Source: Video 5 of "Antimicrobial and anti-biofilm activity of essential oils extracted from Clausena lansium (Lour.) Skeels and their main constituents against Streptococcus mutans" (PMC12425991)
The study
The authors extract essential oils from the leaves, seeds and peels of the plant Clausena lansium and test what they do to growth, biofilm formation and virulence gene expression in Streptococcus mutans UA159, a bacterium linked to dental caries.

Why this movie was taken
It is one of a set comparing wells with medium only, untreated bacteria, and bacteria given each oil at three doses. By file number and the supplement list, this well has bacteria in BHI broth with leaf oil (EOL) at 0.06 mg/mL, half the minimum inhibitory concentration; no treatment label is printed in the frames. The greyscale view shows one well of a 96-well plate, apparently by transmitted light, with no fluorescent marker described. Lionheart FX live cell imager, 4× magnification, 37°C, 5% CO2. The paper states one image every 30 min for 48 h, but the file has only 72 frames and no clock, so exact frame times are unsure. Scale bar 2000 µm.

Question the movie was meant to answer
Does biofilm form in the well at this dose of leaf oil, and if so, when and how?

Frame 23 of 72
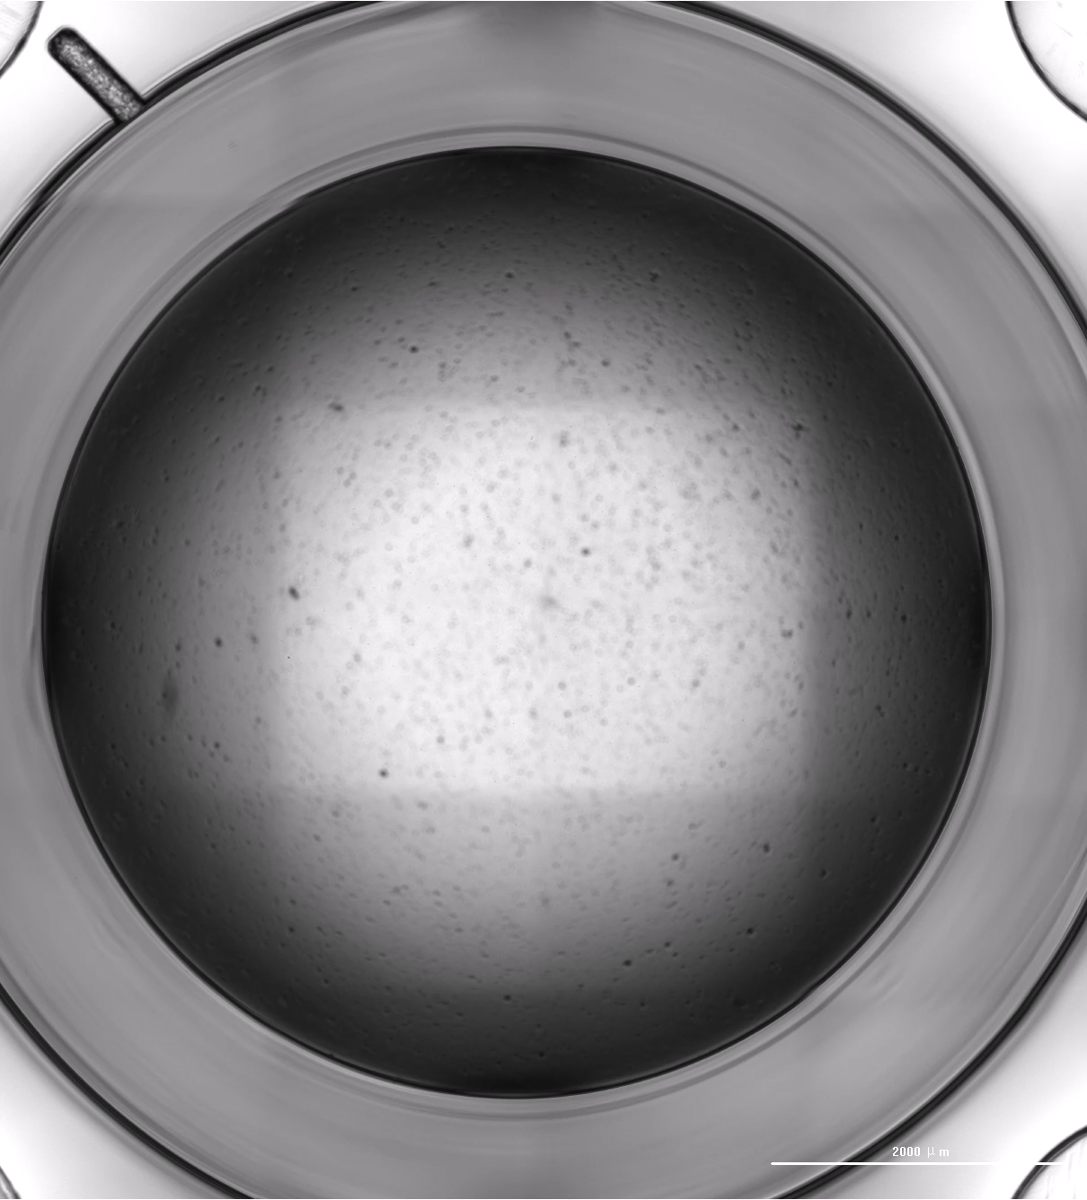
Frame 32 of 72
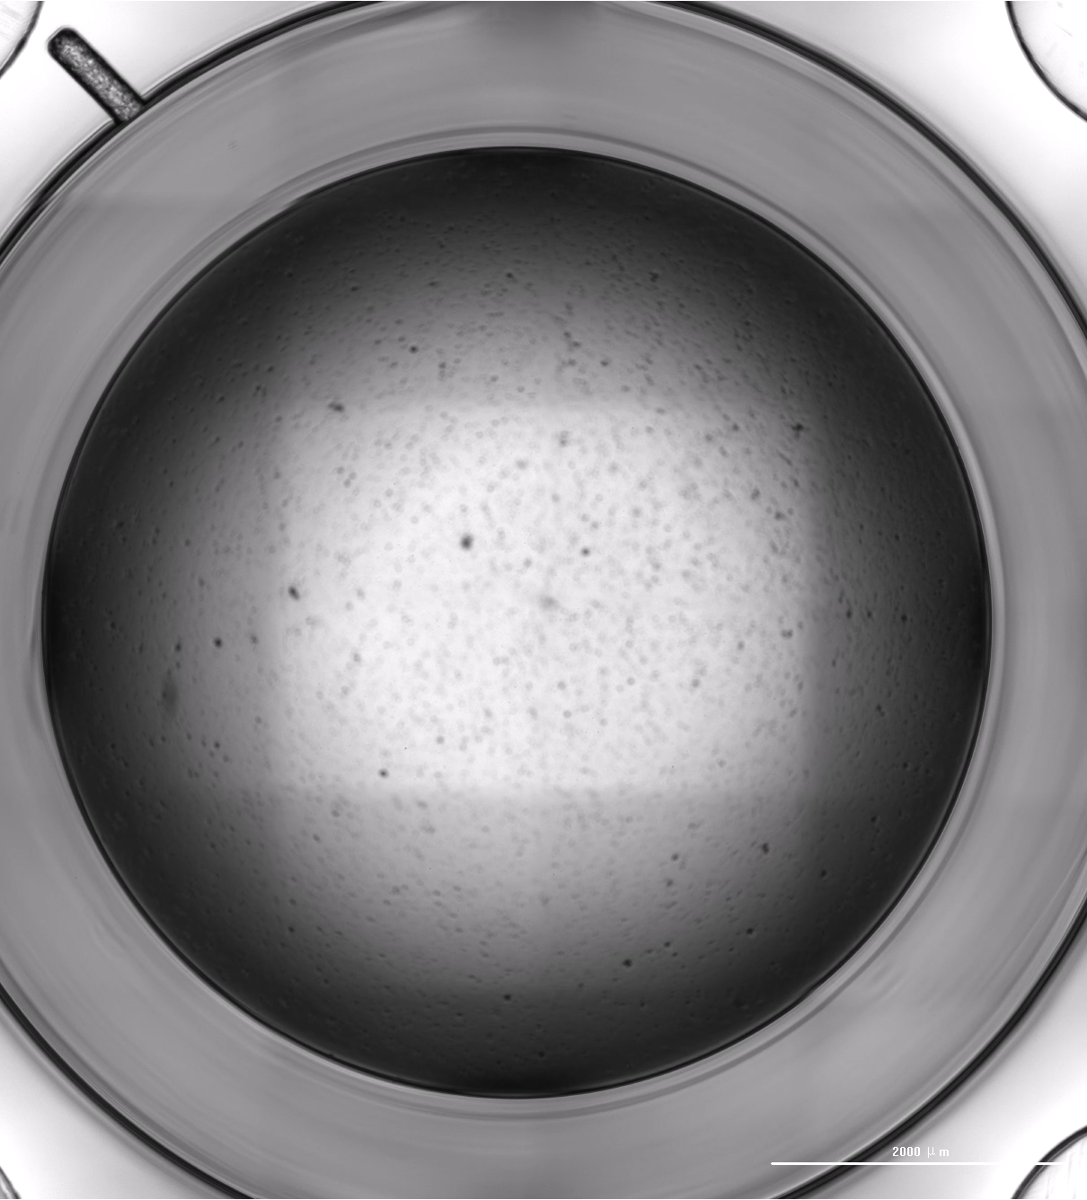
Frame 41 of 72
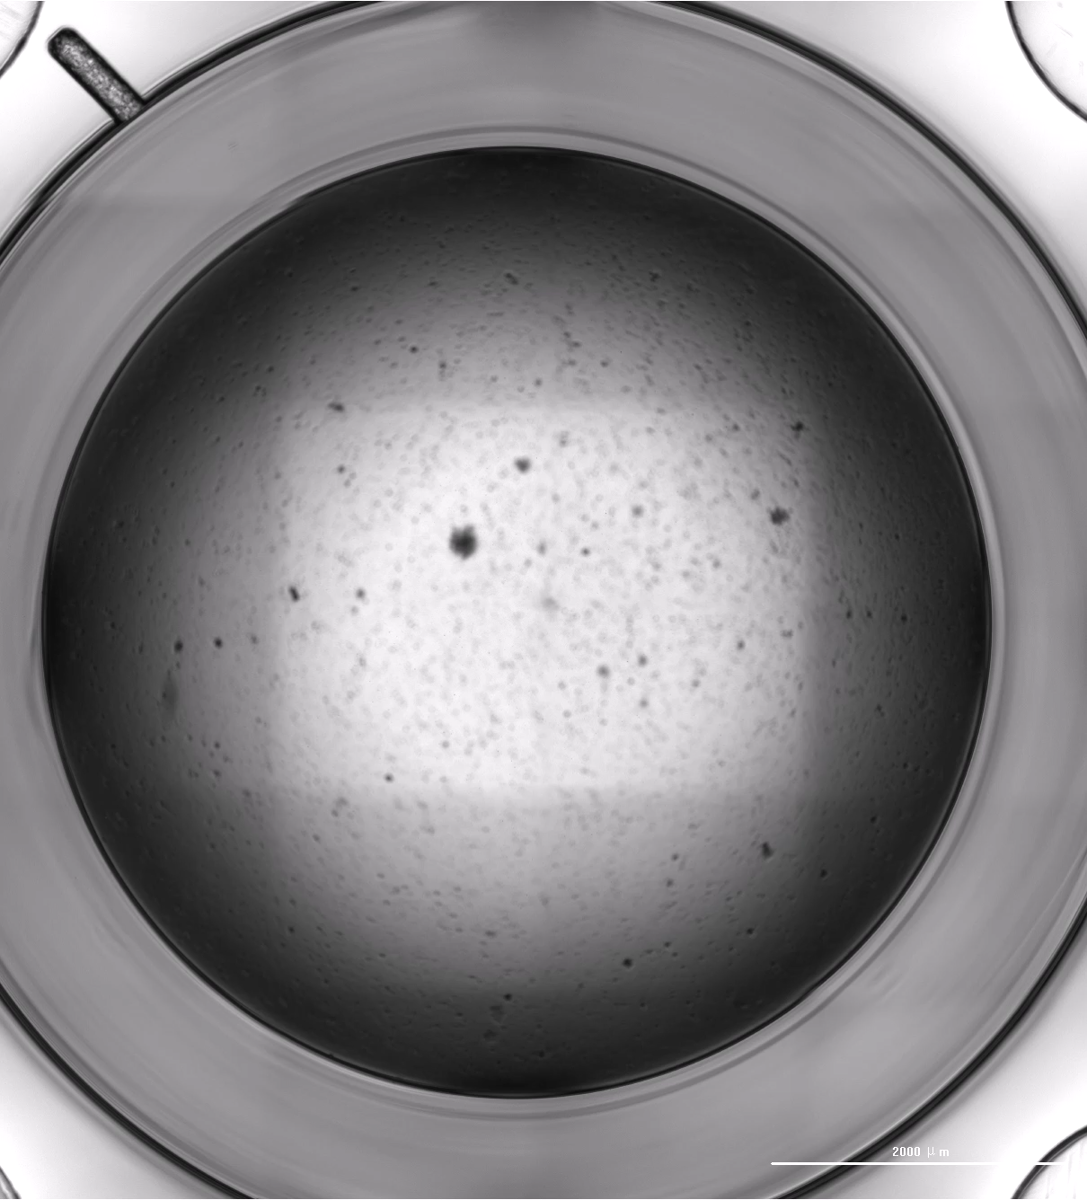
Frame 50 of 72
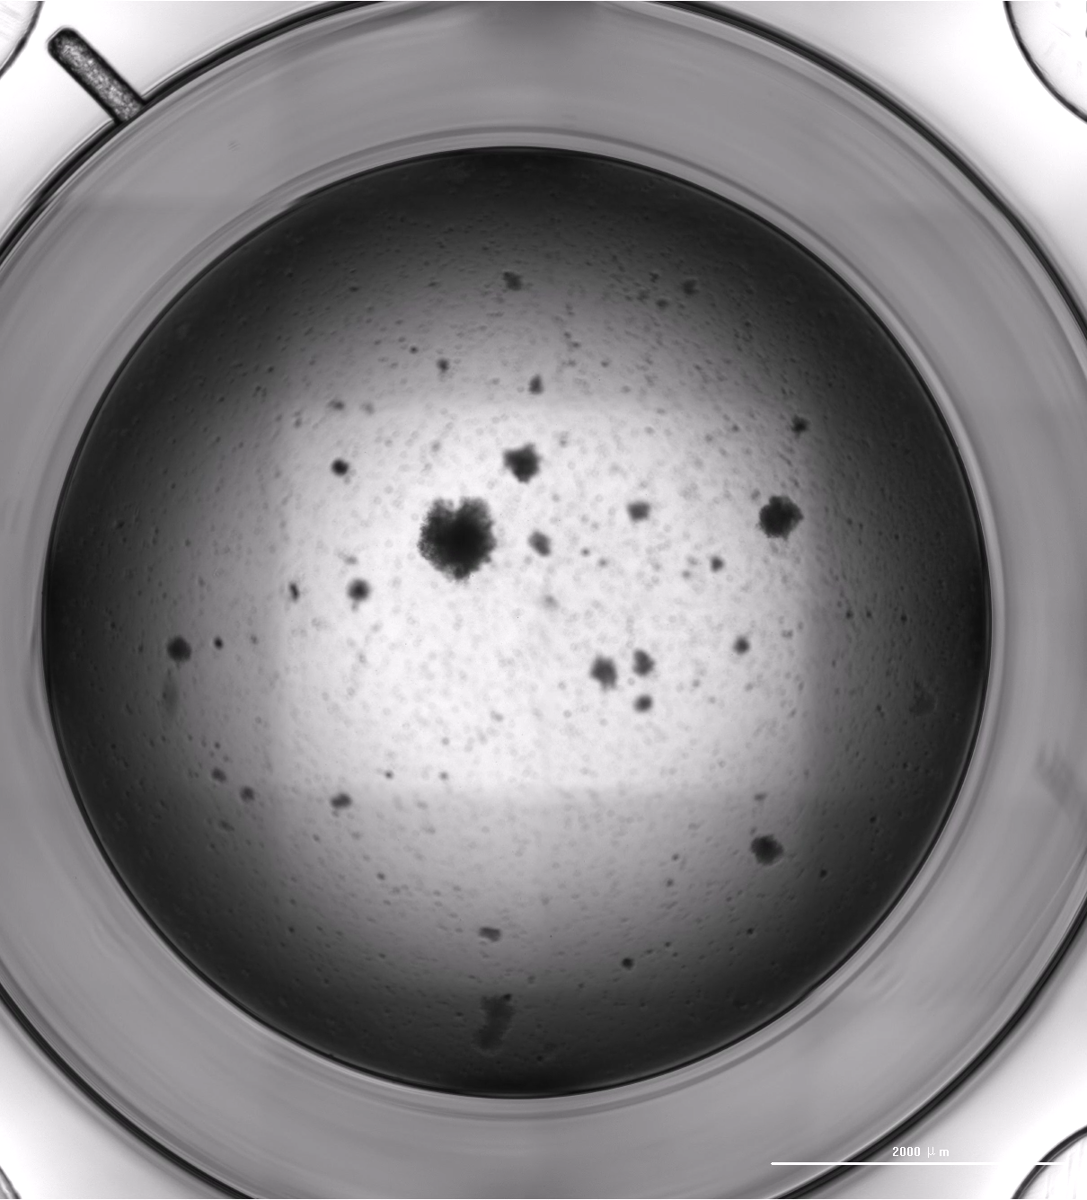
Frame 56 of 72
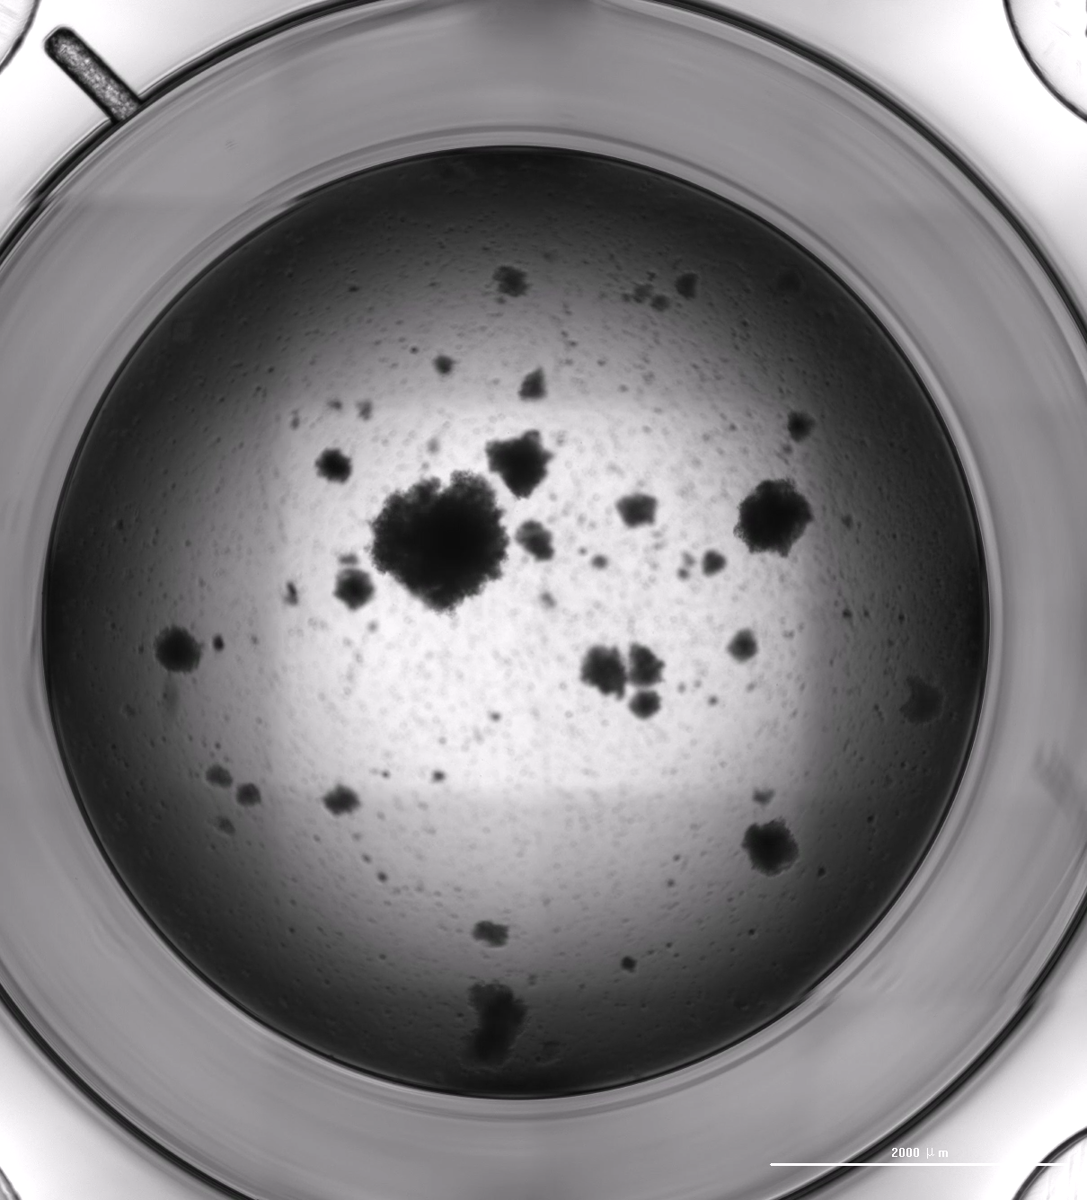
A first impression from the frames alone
Bacteria grow only as dense attached colonies while the broth stays clear to the end. The frames show a few dozen dense, lobed colonies growing in place while light still passes freely between them, even at frame 72. The untreated well described in the notes goes dark throughout within hours. Half-dose oil therefore seems to change the mode of growth as well as its timing. Vigorous colonies would normally be expected to shed chains that cloud the broth. Possible reasons (inference): the oil kills or stalls free cells while clumped cells are sheltered; stress increases chain length, glucan or adhesins; or the founders are rare aggregating variants or a contaminant. A sublethal antimicrobial that pushes cells into aggregates would matter for caries use.

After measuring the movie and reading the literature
Late bacterial colonies stay dense, then turn hazy
With half the blocking dose of leaf oil, a few dozen dense bacterial colonies grow in place under broth that looks clear, but a haze gathers around most of them in the last frames, and in a sister well similar colonies spread into a cloud.

The decisive tests are missing: an untreated well seeded with a few dozen cells, a count of live cells in the broth, and identification of the colonies. What follows describes one well per dose.

The first reader saw something real. In the half-dose leaf-oil well, bacteria appear late as separate dense colonies: 1 object at frame 36, 13 at 48 and 30-39 from frame 56. They grow in place; 22 of 22 present at frame 50 remain on the same spot to the end. The field between them stays bright, 234 at the start and 236 at the end, while the untreated field drops from 255 to 22 by frame 14.

'Clear to the end' needs narrowing. Broth far from colonies does stay clear. Close to them, 30 of 33 colonies gain a haze over frames 60-72, against 5.5% of distant discs. Measured from each frame's own edge, 20 of 21 paired colonies show it and one shows the reverse. I infer released cells, but the measure is not specific: young colonies in Videos 4 and 8 also have dark rings without visible spread, so thickness or blur could contribute.

The sister movies make release plausible. At half-dose seed oil, similar colonies round up and spread into a cloud at frames 46-54; 16 of 17 colony cores lighten. At half-dose peel oil, hundreds of colonies precede clouding. At the leaf-oil MIC only three colonies are detected, very late. Colonies under bright broth thus occur in 3 of 3 other oil wells opened but last to the end in only 1. Even the one untreated well starts with small foci, 14 of 19 re-found a frame later, before a cloud replaces them.

The simplest account, at about 0.55, is that oil leaves few founders and delays them, so a stage that is brief without oil becomes long and visible. Against it, apparent growth rate does not follow dose, and S. mutans tracked elsewhere needed sucrose to build microcolonies. A true shift toward clumping remains open at about 0.25: half-MIC triclosan does this to S. mutans. A clean blank and clear high-dose panels make contamination unlikely, not impossible.

The paper shows the end state in Figure 2 but discusses only delay and dose. What is left as new is modest: a long colony-only phase under this oil, ending in local haze of untested cause.

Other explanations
1. Oil shifts growth toward clumps (chains, adhesins, glucan), about 0.25. For: long colony-only phase; half-MIC triclosan does this in S. mutans (PMC3923858). Against: foci in the 1 untreated well, clouding in 2 of 3 other oil wells; gtf, brpA and luxS down, but measured after 0.5 h only. Not excluded.
2. Rare aggregating or tolerant variants, about 0.1. For: few scattered founders. Against: similar colonies with three different oils. Needs sequencing.
3. Contaminant, about 0.05. Against: 1 of 1 blank is clean, three MBC panels are clear. Identity untested.
4. Imaging artefact for the colonies, under 0.03: ring brightness 129-131, 22 of 22 fixed in place. For the late haze alone, shading or blur from thickening colonies instead of released cells, about 0.3.
5. Free cells below optical detection: not excluded. In Video 2 frame 4 the median is still 236 of 247. 'Clear' means no visible turbidity.

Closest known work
Nearest: PMC3923858 (opened by passages). Half-MIC triclosan in sucrose-free medium turned S. mutans from single attached chains into aggregates and microcolonies, with planktonic OD falling 0.45 to 0.28. Same: sub-MIC agent, attached clumps, fewer free cells. Differs: other agent and strain, endpoint only, more biofilm and higher gtfC/luxS; here the paper reports 85% biofilm inhibition at half MIC and lower gtf/luxS. Left as new: only the time course under this oil, a long colony-only phase and late haze.
PMC7070081 (opened by passages): tracked S. mutans settlers becoming microcolonies; with sucrose and flow, no drug; no microcolonies on glucose/fructose.
PMC7431077 (opened by passages): few single cells establish at sub-MIC antibiotic; resistant Pseudomonas, no colony imaging.
PMC6773874 (opened by passages): sub-MIC cinnamaldehyde lowered S. mutans aggregation, the opposite direction.

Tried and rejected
Clear field as a display effect: rejected, the same measure falls in Videos 2, 8 and 11. Drift: under 1 px. Late haze as general focus loss: not supported in 21 colony-free patches; my first focus patch had rising texture before frame 64 and was replaced. Late haze as a fixed-ring effect of growth: tested with edge-relative rings, haze remains in 20 of 21 pairs. Haze as a specific sign of shedding: failed, since Videos 4 and 8 show rings around young colonies. Growth rate by dose: dropped, does not follow dose. Specks in treated wells rise over frames 1-20 but cannot be identified. Searches found no time-lapse of oil-surviving S. mutans colonies later dissolving.

